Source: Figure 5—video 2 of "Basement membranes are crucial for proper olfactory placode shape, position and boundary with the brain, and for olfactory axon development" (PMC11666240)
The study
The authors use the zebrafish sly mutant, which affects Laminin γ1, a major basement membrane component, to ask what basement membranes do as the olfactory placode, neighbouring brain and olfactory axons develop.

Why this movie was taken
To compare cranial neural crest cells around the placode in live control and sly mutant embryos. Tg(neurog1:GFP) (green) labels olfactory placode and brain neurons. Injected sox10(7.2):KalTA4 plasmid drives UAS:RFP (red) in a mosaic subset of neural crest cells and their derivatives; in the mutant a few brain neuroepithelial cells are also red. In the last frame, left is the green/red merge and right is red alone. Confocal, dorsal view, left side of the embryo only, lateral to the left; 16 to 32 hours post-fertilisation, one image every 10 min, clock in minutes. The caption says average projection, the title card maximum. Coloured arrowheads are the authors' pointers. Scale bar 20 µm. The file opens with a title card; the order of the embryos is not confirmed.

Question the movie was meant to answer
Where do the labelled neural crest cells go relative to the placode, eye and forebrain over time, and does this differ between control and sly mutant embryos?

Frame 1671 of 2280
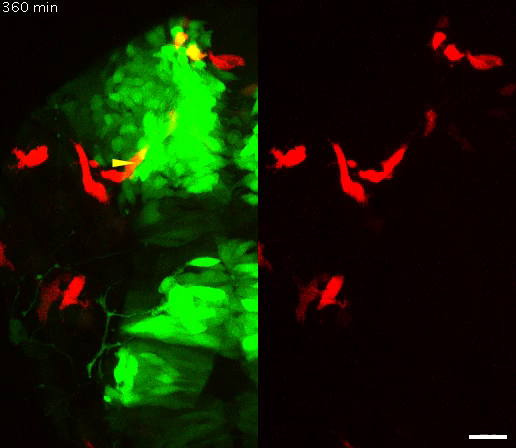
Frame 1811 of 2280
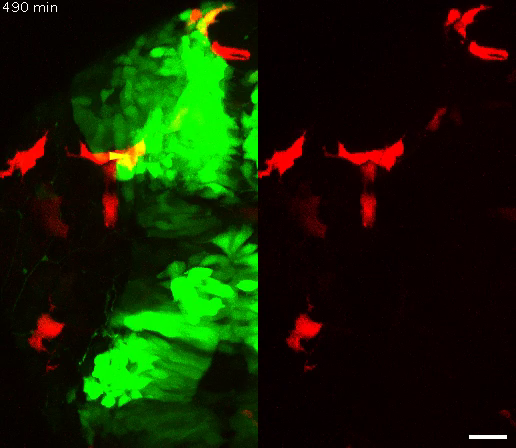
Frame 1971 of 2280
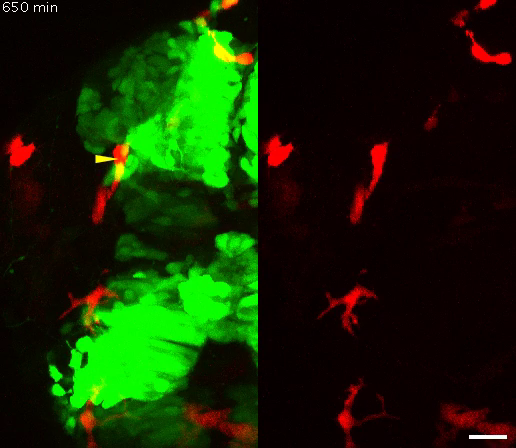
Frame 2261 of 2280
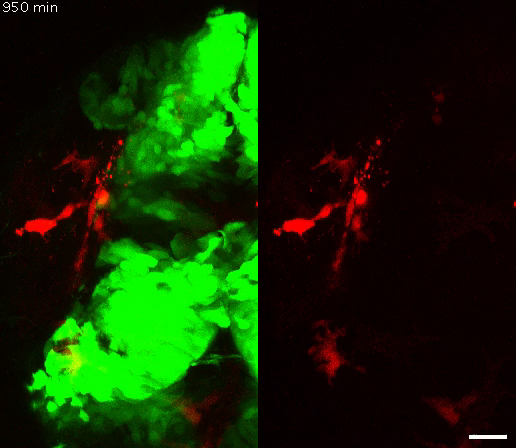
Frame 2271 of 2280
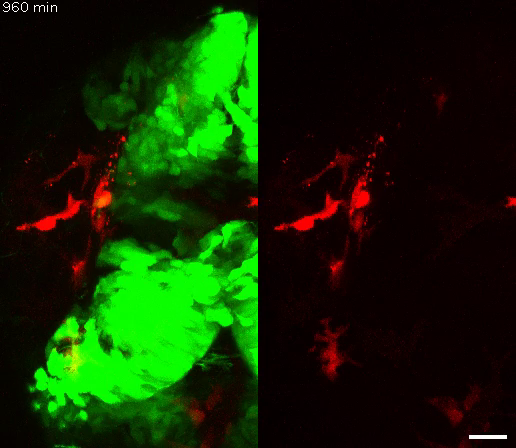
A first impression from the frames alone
An RFP cell becomes nested in GFP-poor hollows at the disrupted brain edge. A branched RFP cell lies behind the bulge at 570–650 min. It or another RFP cell then overlaps the bulge from about 690 min, and by 890–960 min RFP lies beside and within dark hollows in the GFP mass. Simple superposition in a maximum projection would not by itself make hollows in bright GFP, so the neurons are displaced or absent there. A crest cell could be entering through a basement membrane gap, or wrapping escaped neurons as they form a ganglion-like mass. The earlier notes describe neuronal escape but not this RFP-associated hollowing. The RFP cell could also be one of the mutant's labelled brain cells, and the hollows could have formed independently.

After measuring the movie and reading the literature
Crest-labelled cell overlaps gaps among escaping neurons
In one laminin-mutant zebrafish embryo, a branched cell carrying the neural crest label moved over or into a ragged bulge of nerve cells and came to overlap a gap that was already there, while another large gap nearby stayed almost free of the label.

First, what could not be tested: whether the red cell and the hollows share a depth, whether the cell is neural crest, whether local tissue flow carried it, and whether a basement membrane gap lies here. All need the original stack or markers. Everything below is one cell in one mutant embryo, with one control.

In the laminin γ1 mutant, GFP-labelled cells form a ragged bulge at the lateral edge of the posterior brain; the control edge stays smooth. Two red cells were involved in the report. The anterior one stays in front of the bulge. A different cell enters from behind at about 500 min, rounded on the brain's flank, branches, and overlaps the bulge from about 690 min to the end. Its centroid shifts about 21 µm, part of it shape change, while the field drifts about 3 px.

The hollows are genuine: green falls from saturation to 31-60 in lasting patches. But they are not generally red. Pooled, hollows hold no more red than the surrounding bulge (shift-test p 0.31-0.84), while the same test finds the red cell itself (p 0.002-0.004). Only 13 of 69 hollow-timepoints are at least 20% red. Of two large hollows, the lateral one begins as an outside cleft that bodies close around, is red-free at 800-840 min, then fills, with 83% of its pixels red at 920 min. The medial one stays at 12-16 grey levels throughout.

Some measurements point the other way. Small crevices beside the cell body become visible at 790-820 min, after it arrived, and are 23-65% red. The lateral hollow shrinks to about 110 px, then regrows to 269 px as red enters. Widening by the cell, or unmasking of a cell at another depth, would give this.

The best reading is that cells spilling from a brain without a basement membrane leave clefts, and one mesenchyme-like cell enters an existing one (about 50%). Overlap at another depth is about 28%, active widening or wrapping about 15%, a labelled brain cell about 7%.

The source passages and figures examined, including the only figure of this experiment (Fig. 5 supplement 2), cover crest at the eye/placode and forebrain/placode interfaces, not this site. Neurons leaving laminin-deficient brain are known in zebrafish laminin α1 mutants, and neurons crossing a broken brain surface are known in mouse. What remains new is a single red cell overlapping clefts among such neurons, which is modest.

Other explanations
1. The cell lies above or below the clump and is seen through hollows (about 28%). FOR: red overlaps saturated green from 690 min with little green change until about 790 min; opening gaps would then unmask it. AGAINST: its processes look contoured to crevices and fill the lateral hollow progressively. Not excluded.

2. The cell opens or widens hollows, or wraps neurons (about 15%). FOR: red crevices beside its body at 790-820 min; the lateral hollow regrows from about 110 to 269 px as red enters. AGAINST: no pooled enrichment (p 0.31-0.84 with a working positive control); the lateral hollow precedes red; the medial hollow is almost red-free; gaps exist before arrival. Widening is not excluded; making all the hollows is disfavoured.

3. It is a labelled neuroepithelial cell (about 7%). FOR: the caption says some brain cells are RFP-positive; thin processes extend over the brain at 550-570 min. AGAINST: compact, bright, rounded then multipolar, at the lateral surface and moving, unlike the dim medial RFP cells.

4. Noise, compression or saturation makes the hollows: rejected; deep minima persist.

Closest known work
NEAREST OPENED: PMC2857861 (passages): zebrafish laminin alpha1 mutants; facial motor neurons leave the hindbrain through basement membrane holes into mesenchyme. Same: laminin loss, live imaging, neurons outside the brain. Different: other neurons and region; crest not mentioned in passages read. LEFT AS NEW: one RFP cell overlapping clefts among such neurons.
PMC11666240 (source, opened): sly crest misplacement and placode/brain intermixing; not this site.
PMC3706371 (passages): mouse Gpr56/Itga3, neuronal overmigration through breached pial membrane.
PMC3893534 (passages): dystroglycan-null cerebellum, granule neurons go out through basal lamina gaps into leptomeninges.
PMC3601810 (passages): sox10:eGFP crest ingresses into the wild-type olfactory epithelium; normal entry into a different tissue.
Abstracts only: PMC7044464, PMC4890675, PMC2131750.

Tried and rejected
Pooled enrichment of red in hollows by shift test: none, with a working positive control. The anterior branched RFP cell as the nested one: rejected by tracking. Noise or compression as cause of hollows: rejected. Other movies as replicates: unsuitable. Registration to test whether the cell is merely carried: global drift only about 3 px, local flow not resolved. Searches for crest or meningeal cells entering a laminin-deficient brain: no direct match, open titles and abstracts only. Elapsed-time column of a check discarded.

